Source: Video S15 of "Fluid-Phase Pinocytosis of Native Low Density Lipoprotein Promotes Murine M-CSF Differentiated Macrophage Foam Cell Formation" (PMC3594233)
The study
The authors grow macrophages from mouse bone marrow with the growth factor M-CSF and test, with inhibitors and mutant mice, how these cells take up LDL and extracellular fluid. One uptake route they examine is macropinocytosis, in which fluid is enclosed in large vacuoles called macropinosomes.

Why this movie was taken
It is the control-peptide half of a pair testing the GTPase dynamin; the other half uses a dynamin inhibitory peptide. Wild-type macrophages were pretreated for 30 min with 20 µM control peptide without serum or M-CSF, then filmed in fresh serum-free medium with M-CSF (50 ng/ml) and the same peptide. The caption words the control as "myristoylated dynamin inhibitory peptide (control)", so its exact nature is unclear. Single-panel phase contrast, 20X objective, no fluorescent marker. The methods give one image every 10 s for 30 min; no clock or scale bar is seen in the supplied frames.

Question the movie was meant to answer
What do the surface and vacuoles of macrophages do over time in M-CSF with control peptide, as a baseline for comparison with the inhibitory peptide?

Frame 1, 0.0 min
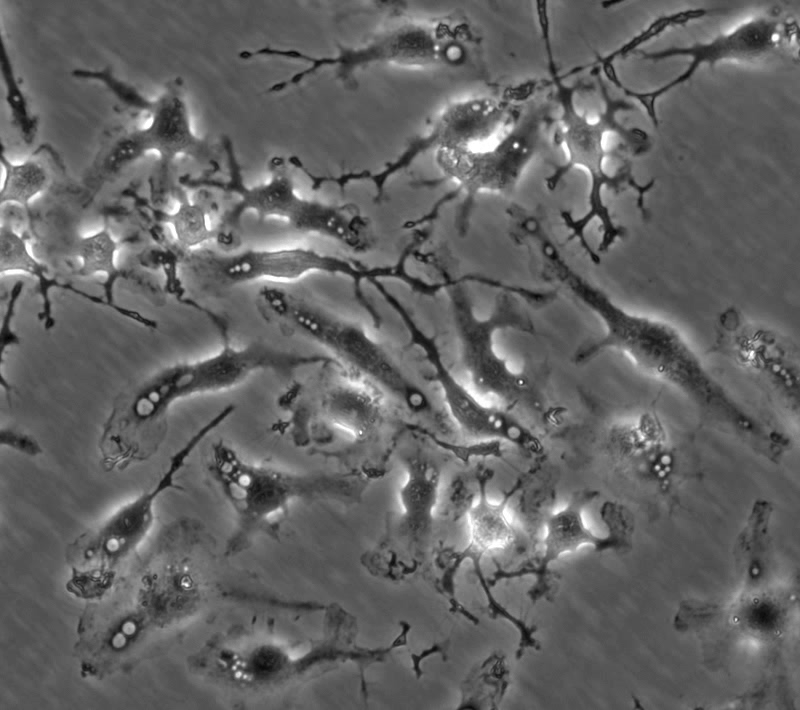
These are macrophages grown from mouse bone marrow, cells that continually sample the fluid around them. In macrophages generally, M-CSF binds its receptor tyrosine kinase (CSF1R) and, through PI3-kinase and Rac, drives actin to push up membrane ruffles. Some ruffles close over medium and seal as macropinosomes, which move inward, fuse, shrink and deliver fluid, with any dissolved LDL, to lysosomes. Dynamin is the GTPase that pinches off clathrin-coated and some other vesicles; whether macropinocytosis needs it is the question behind this pair, and this control should supply the baseline.

The population is already polarised and endocytically active. Many cells are spindle-shaped or extend branched, beaded processes, while others spread thin lamellae. Dark, crumpled folds at several cell tips are probably ruffles, and round vacuoles lie just behind some of them, as in the central spindle cells. The vacuoles look bright because their watery contents are less refractile than cytoplasm, which fits macropinosomes. One frame cannot show when they formed: they could follow M-CSF return or persist from before, since the delay between adding M-CSF and filming is not given. A few compact cells with bright halos are thicker and less spread, with few obvious vacuoles.

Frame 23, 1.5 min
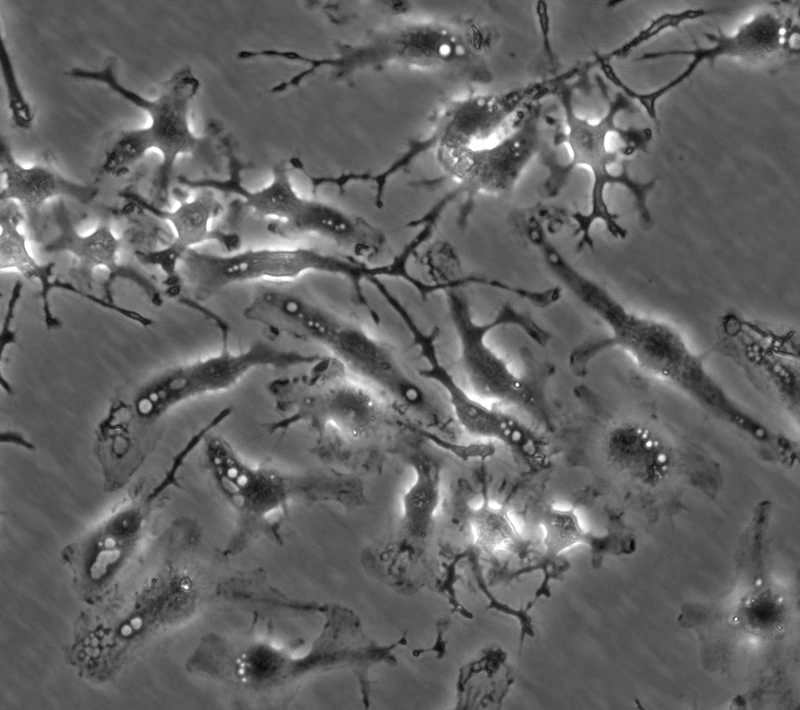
The macrophages are turning ruffles into fluid-filled vacuoles within about a minute, so the vacuoles seen at the start are being added to now and are not only leftovers. The clearest case is the spindle cell near the lower left: the crumpled ruffle at its broad tip rounds up by about 0.7 min, then gives way to large, irregular bright compartments, probably new macropinosomes crowding or fusing. Its neighbour below follows slightly later, ruffling at its tip and then holding a cluster of pale vacuoles there. In the spread cell toward the right, a crumpled mass over the body disappears by 0.5 min while vacuoles persist and become more numerous beside it.

This order fits Rac-driven actin raising membrane that folds, closes and then loses its actin, though phase contrast cannot show sealing or fluid entry. Older vacuoles, such as the central spindle cell's, persist, so clearance is slower than formation. Long branched processes hardly move while tips remodel, placing the activity mainly at the ruffling ends.

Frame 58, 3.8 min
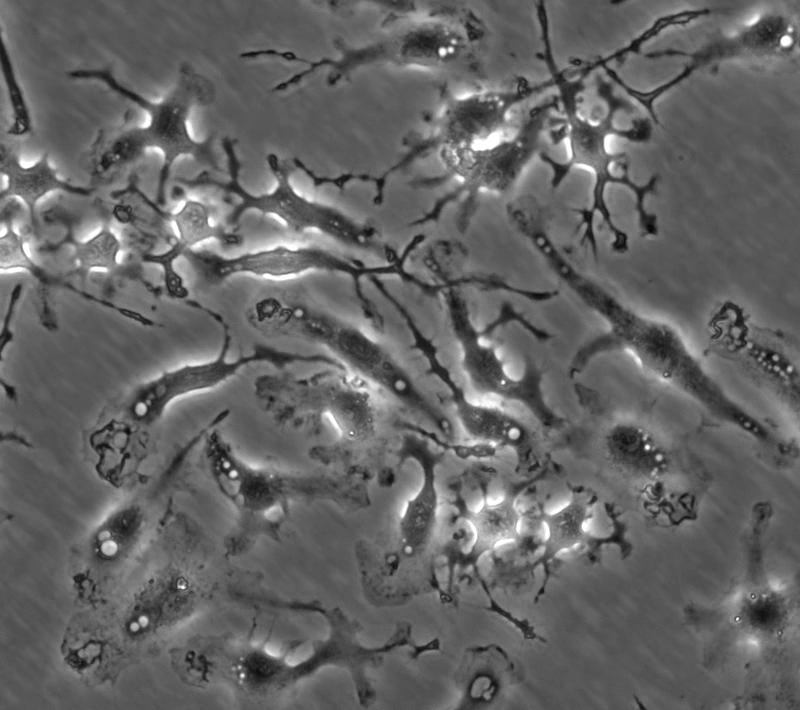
The macrophages are now merging macropinosomes into fewer, larger ones while opening new ruffles. In the central cell with the long beaded process, a pale compartment just behind the ruffling tip rounds up, meets the nearest older vacuole in a figure-of-eight at about 2.4 min and leaves one large round vacuole by 2.6 min, while the small vacuoles behind it stay separate. Fusion of those two is the likeliest explanation, although overlap could look similar for a frame or two. The lower-left spindle cell's irregular compartments resolve into round vacuoles by about 2.2 min, supporting the earlier reading of crowding or fusion; a sphere is the shape a fluid-filled membrane relaxes to.

Ruffling also restarts in cells that already hold vacuoles: the spread cell at right raises a crumpled patch beside its vacuoles from about 2.2 min and carries it out onto the lamella, and the long central spindle cell ruffles at its upper tip. A cell at the lower edge ends with a large vacuole where its ruffle had been. Uptake thus probably runs in repeated, unsynchronised local bouts, with M-CSF sustaining the actin activity.

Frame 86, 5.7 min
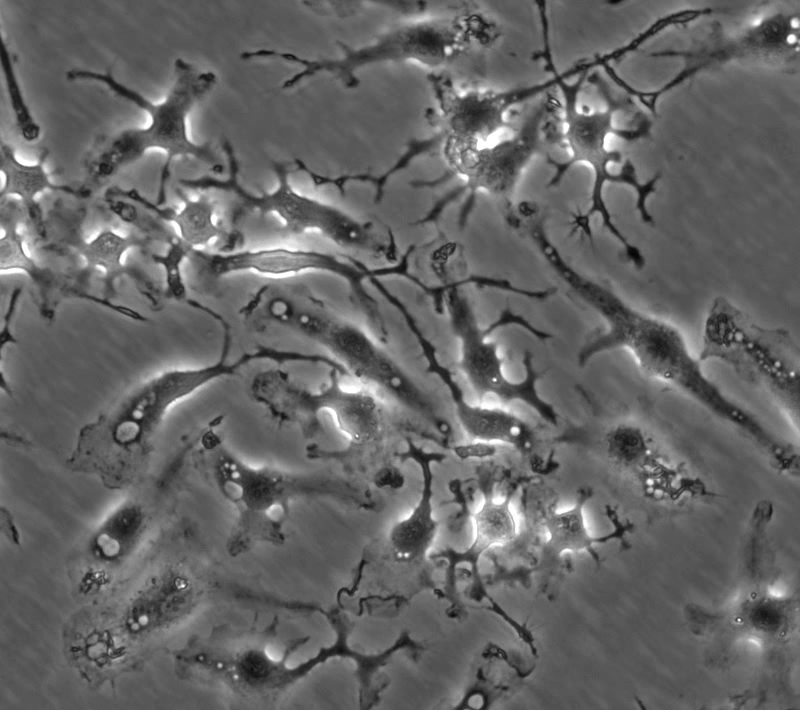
The macrophages have now completed several ruffle-to-vacuole cycles, each taking roughly two to four minutes from first fold to round vacuole. In the curved spindle cell left of centre, the broad ruffle at its tip contracts into a tight cluster of compartments by about 5 min. One large round vacuole then lies closer to the body, and the tip spreads again as a flat lamella. The long central spindle cell's restarted ruffle likewise gives way to a round vacuole, and the spread cell at right replaces its folds with a vacuole cluster. The cell near the lower edge instead gains a row of small vacuoles, so bouts vary in yield.

In the lower-left cell with paired vacuoles, the two now appear joined, probably fusing, though overlap could look similar. Elsewhere a bout is only beginning: the narrow-necked cell below centre, which already holds two small vacuoles, lifts the margin of its broad lamella into a long curled fold from about 5.2 min. New ruffling at the uppermost cell and the bottom-edge cell, which both already hold vacuoles, supports repeated, unsynchronised uptake under control peptide.

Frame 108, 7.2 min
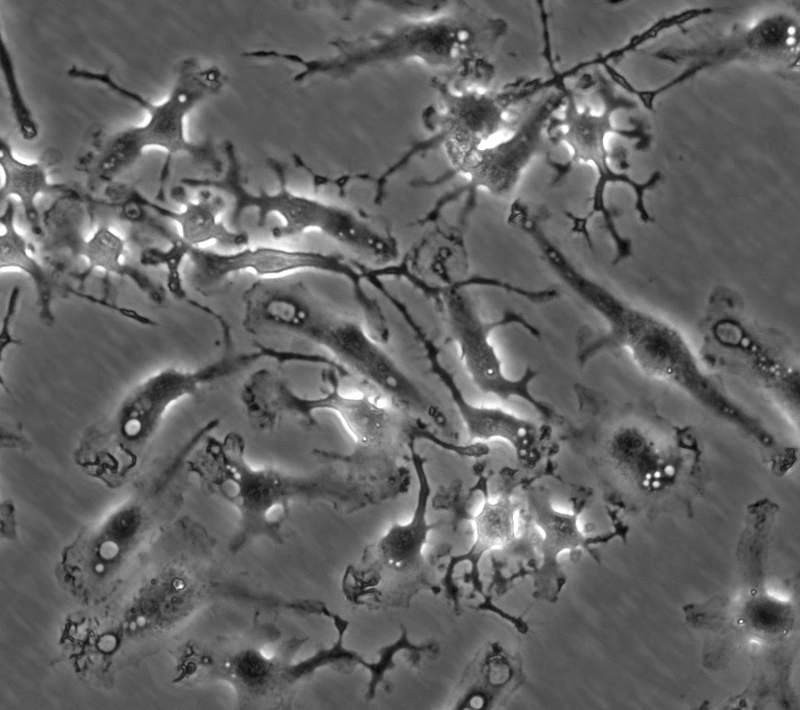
The macrophages are completing another round of uptake, and several cells now cycle again at the same tip. In the bottom-edge cell, a curved ruffle draws into a compact, ring-like mass by about 6.4 min and gives way to a large vacuole by 7.2 min, as expected if folds close around medium. The long central spindle cell folds its tip again near 6.2 min, then holds a large oval vacuole behind a fresh lamella; it forms where new compartments crowd against the older vacuole, so fusion probably contributes. The right-edge cell likewise replaces a cluster of compartments with one large vacuole, probably by fusion.

The lower-left cell's joined pair rounds into a single sphere by about 6.3 min, favouring fusion over overlap, and its tip folds leave a small new vacuole by 6.8 min. The curved spindle cell's main vacuole looks smaller and brighter, perhaps from early fluid loss, while its flat lamella crumples into new folds. In the narrow-necked cell, the curled margin keeps folding and sweeps in over the lamella toward the body, without yet yielding a clear large vacuole.

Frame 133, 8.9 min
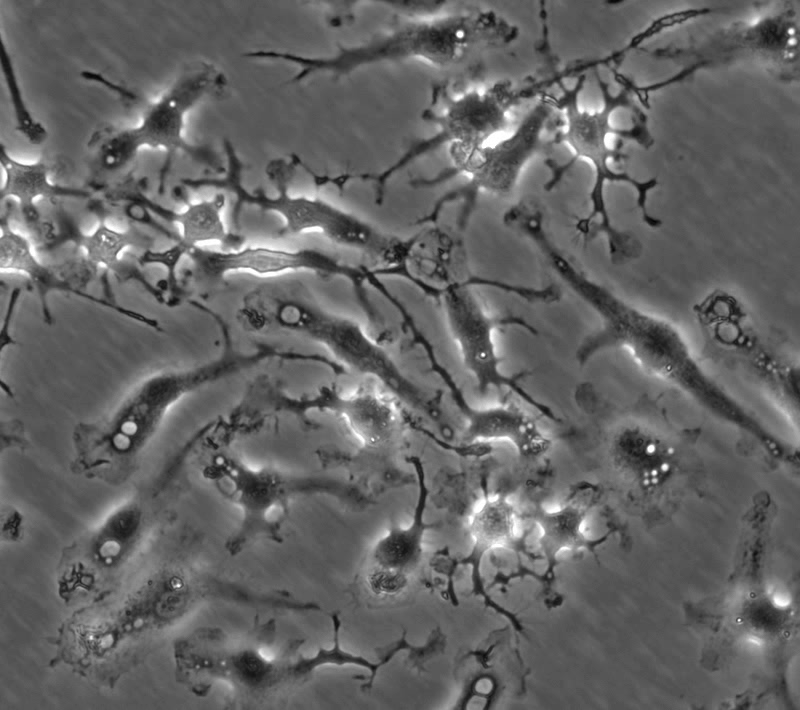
The macrophages are adding new macropinosomes to older ones and carrying some inward. In the bottom-edge cell, the large vacuole formed near the tip travels back to lie against an earlier one, while fresh lamella spreads where it had been; motor transport or rearward actin flow could drive this. The curved spindle cell's crumpled tip yields a second round vacuole by about 8.4 min, which settles beside the first without visibly fusing, so contact need not mean immediate merging.

The spread cell at right shows the same order over its body: folds appear near 7.8 min, vanish by 8.6 min and leave an extra bright vacuole. The narrow-necked cell is slower, with its folds sweeping together into a compact mass beside the body only by 8.9 min, still without a clear vacuole. The long central spindle, right-edge and lower-left cells are already refolding their tips while keeping vacuoles, so retained vacuoles do not stop the next bout.

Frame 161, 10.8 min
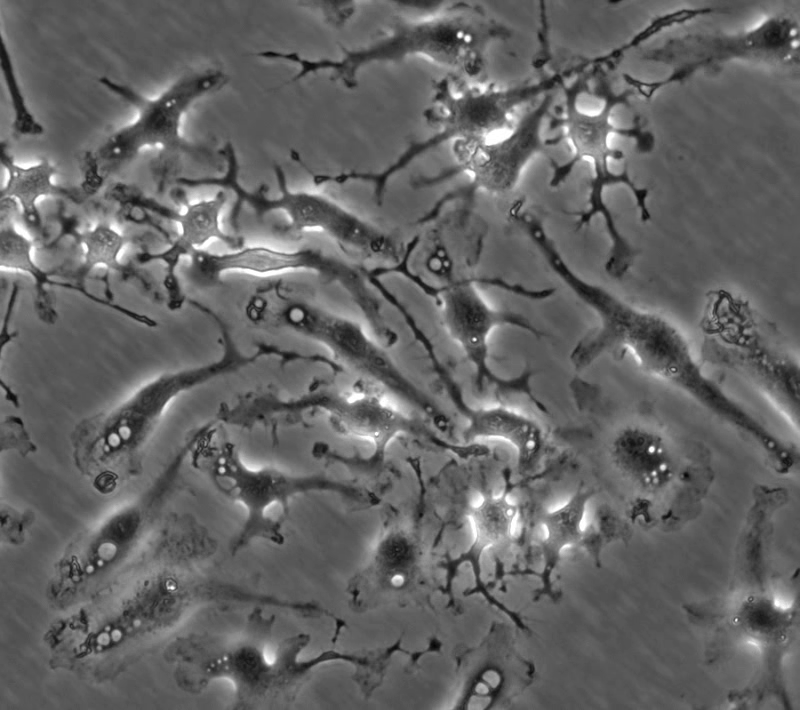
The macrophages are now shrinking older macropinosomes while making new ones. The long central spindle cell's large vacuole becomes smaller and brighter, and the outlines of the curved spindle cell's pair each lose about a quarter or more of their area, strengthening the earlier hint of fluid loss. In macrophages generally, sodium and chloride leave through macropinosome channels and water follows, concentrating solutes such as LDL and freeing membrane for recycling (PMC9203271); a slight focus change could mimic part of this.

The narrow-necked cell finally completes its slow bout: its compact folds become bright, slit-like compartments by about 9.5 min, then one round vacuole by 10.4 min, while new lamella spreads around the body. Its earlier delay was therefore slow closure or consolidation, not failure. In the central cell with the long beaded process, tip folds leave several small vacuoles that give way to one larger one by 9.7 min, again suggesting fusion.

The bottom-edge cell ruffles near 9.5 min and gains another vacuole beside its retained pair. The right-edge cell raises tall, crumpled folds just beyond its large round vacuole, which they partly cover; the vacuole seems to be kept beneath, so a new bout is starting without loss of the old one.

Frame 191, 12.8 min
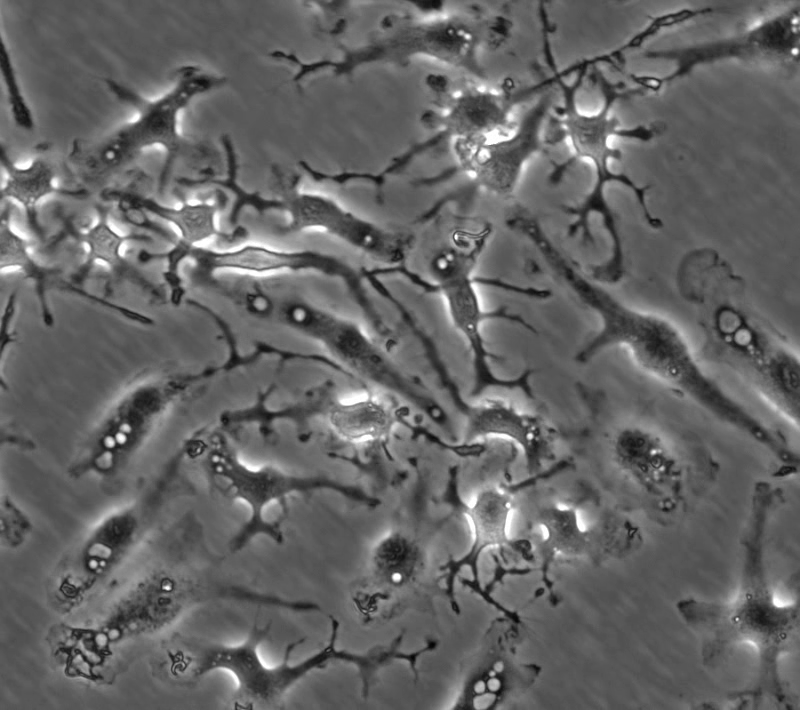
The macrophages are turning broad lamellae into compact folds and sealing some into new vacuoles, while older macropinosomes shrink. The right-edge cell's tall folds round into a large outer compartment by about 11.8 min, next to an inner round vacuole that is probably the one retained from before; the two then sit side by side with fresh lamella beyond, so that bout probably did end in uptake.

The long central spindle cell shows consolidation most clearly: crumpled membrane at 11.1 min becomes a small cluster, then one round vacuole by 12.2 min that looks slightly smaller and brighter by 12.8 min. Fusion followed by fluid loss is likely. The curved spindle cell's ring-like fold similarly becomes a round vacuole that joins its older, brighter ones as the tip lamella withdraws.

The branched central cell spreads a wide lamella by 11.5 min, then draws its edge into a curled ruffle toward its vacuoles, without clear closure yet. The narrow-necked cell also refolds beside its retained vacuole, so even this slower cell cycles repeatedly.

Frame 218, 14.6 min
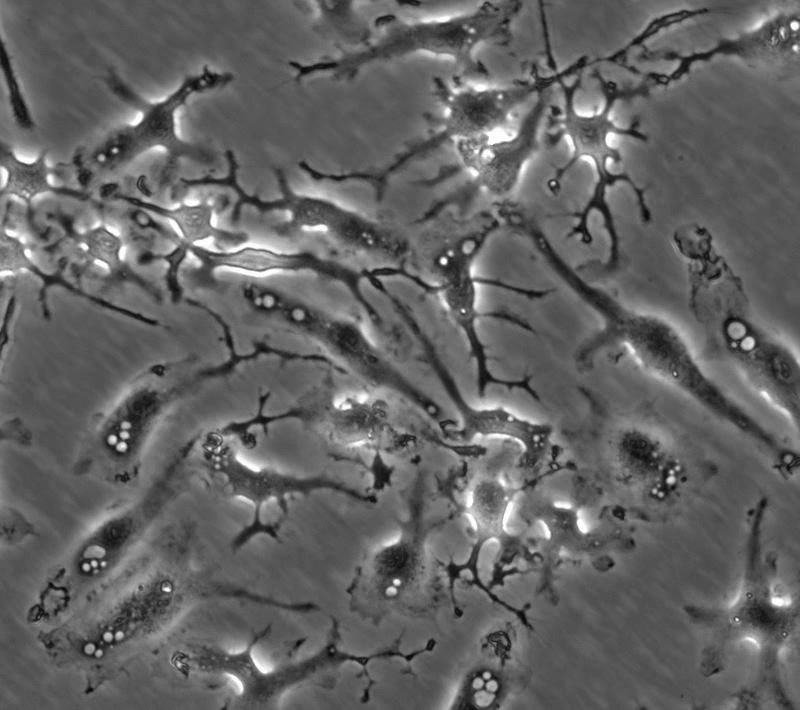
The macrophages are closing several ruffles left open earlier, while a rounded cell joins the remodelling. In the branched central cell, the curled ruffle crumples and compacts, and by 14.3 min a large pale compartment sits at the end of a short row with the cell's older, brighter vacuoles. It rounds up by 14.6 min as a small vacuole beside it disappears, while the brightest older one persists. That cell's unresolved fold therefore probably sealed, perhaps absorbing one small neighbour. The spread cell at right makes a broader crumpled mass by 13.4 min that shrinks into a ring-like remnant and leaves a cluster of bright vacuoles. One large ruffled area can evidently yield several macropinosomes.

The narrow-necked cell relaxes much of its fold into flat lamella, but a remnant becomes a second vacuole that moves in beside the first by 14.6 min, so probably only part of the membrane was enclosed. The right-edge cell's pair shrinks as its lamella refolds, so fluid loss and new ruffling run together.

The compact, haloed central cell flattens and puts out irregular folds by 14.3 min, showing that compact cells can become active.

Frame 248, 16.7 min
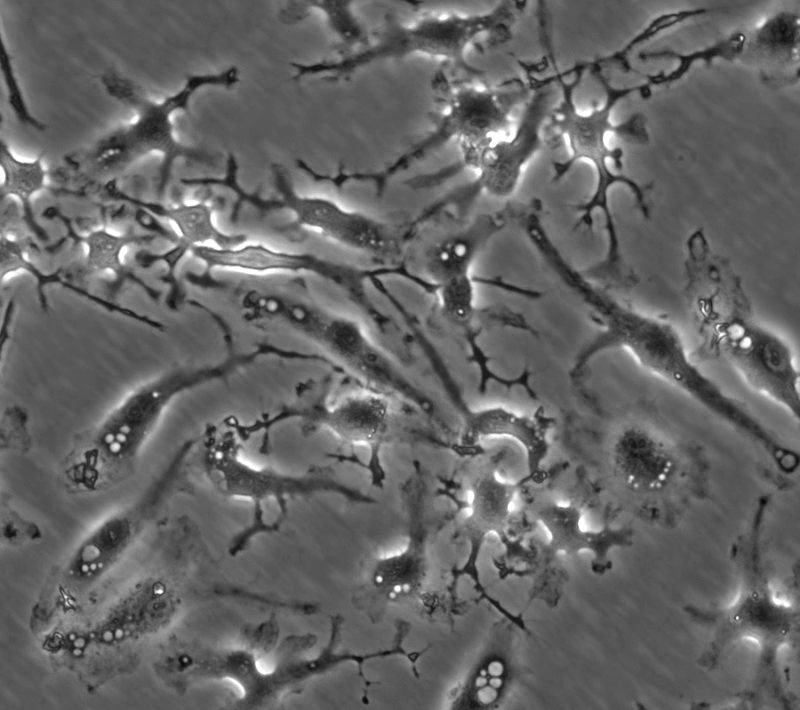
The macrophages are still taking up fluid, and the bottom-edge cell shows a whole bout in about a minute. Its tip ruffle closes into a ring by 15.0 min, becomes a round vacuole by 15.3 min and reaches the older cluster by about 15.6 min. The vacuoles then sit packed but separate, so inward transport outpaces fusion here, and the tip is left without a ruffle.

Where a ruffle starts is not fixed to the cell tip. The spread cell at right raises folds at the margin of its lamella near 15.0 min; they sweep toward the body, vanish by 16.3 min and leave an arc of small vacuoles, consistent with rearward actin flow. The right-edge cell's folds travel similarly, ending as bright slits beside its shrinking pair, not yet clearly sealed.

The narrow-necked cell gains several vacuoles as its lamella folds, while the curved spindle cell begins another compact fold. The central compact cell keeps ruffling without a clear large vacuole, so ruffling alone does not guarantee uptake.

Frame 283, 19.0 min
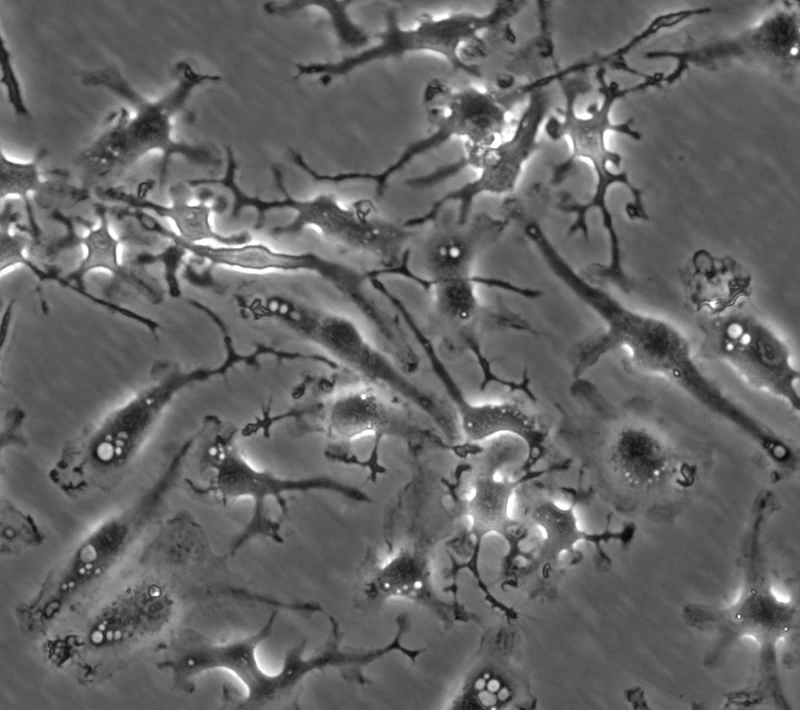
The macrophages are still drinking in bouts, and the curved spindle cell gives another full cycle. Its compact tip fold gives way to a large compartment by 17.8 min, which rounds up beside the smaller, older vacuoles by 18.6 min, and the tip has already ruffled again by 19.0 min. In the lowest of the lower-left cells, the row of small vacuoles is replaced by a larger one with a few small ones, probably through fusion or new closure, while its tip crumples afresh.

The right-edge cell shows how variable closure is. Where bright slits lay beside its vacuoles, one small pale vacuole appears by 17.4 min and then brightens, so most of that membrane was probably open fold and only a little was enclosed. The lamella beyond rises into a broad, crumpled ruffle, with a ring-like fold held at its outer tip.

In the spread cell at right, the arc of vacuoles shrinks and dims as a new fold appears beside it by 17.5 min, and that fold remains unresolved. The central compact cell loses much of its ruffling without a large vacuole, suggesting a bout that yielded little uptake.

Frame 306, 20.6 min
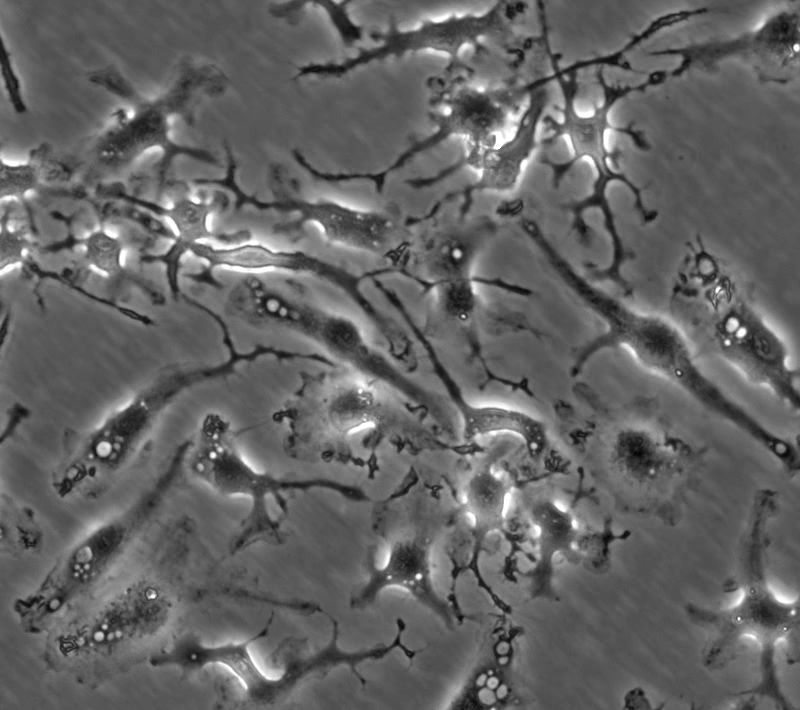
The macrophages are closing another set of ruffles while a previously low-yield cell spreads. In the right-edge cell, the broad crumpled ruffle contracts from about 19.7 min into rings and bright slits outside its retained pair. The rounded compartment at the outer tip is no product of this contraction, because it was there before it, and no new large vacuole is clear by 20.6 min, so closure is unproven. The bottom-edge cell raises a ring at its tip at 20.0 min, and it becomes a short row of vacuoles leading to the older cluster. The long central spindle cell gains a larger vacuole behind its folds by 20.0 min, which shrinks as the folds flatten into lamella by 20.6 min.

The haloed cell just below that spindle extends a wide lamella with folds around its margin from about 19.6 min, probably through broad actin assembly, with no clear large vacuole yet. The spread cell at right loses its unresolved fold without one, so that bout probably failed or yielded only small vesicles. Meanwhile the narrow-necked cell's vacuoles become fewer and smaller while lamella spreads on the opposite side of its body, consistent with fluid loss and membrane return.

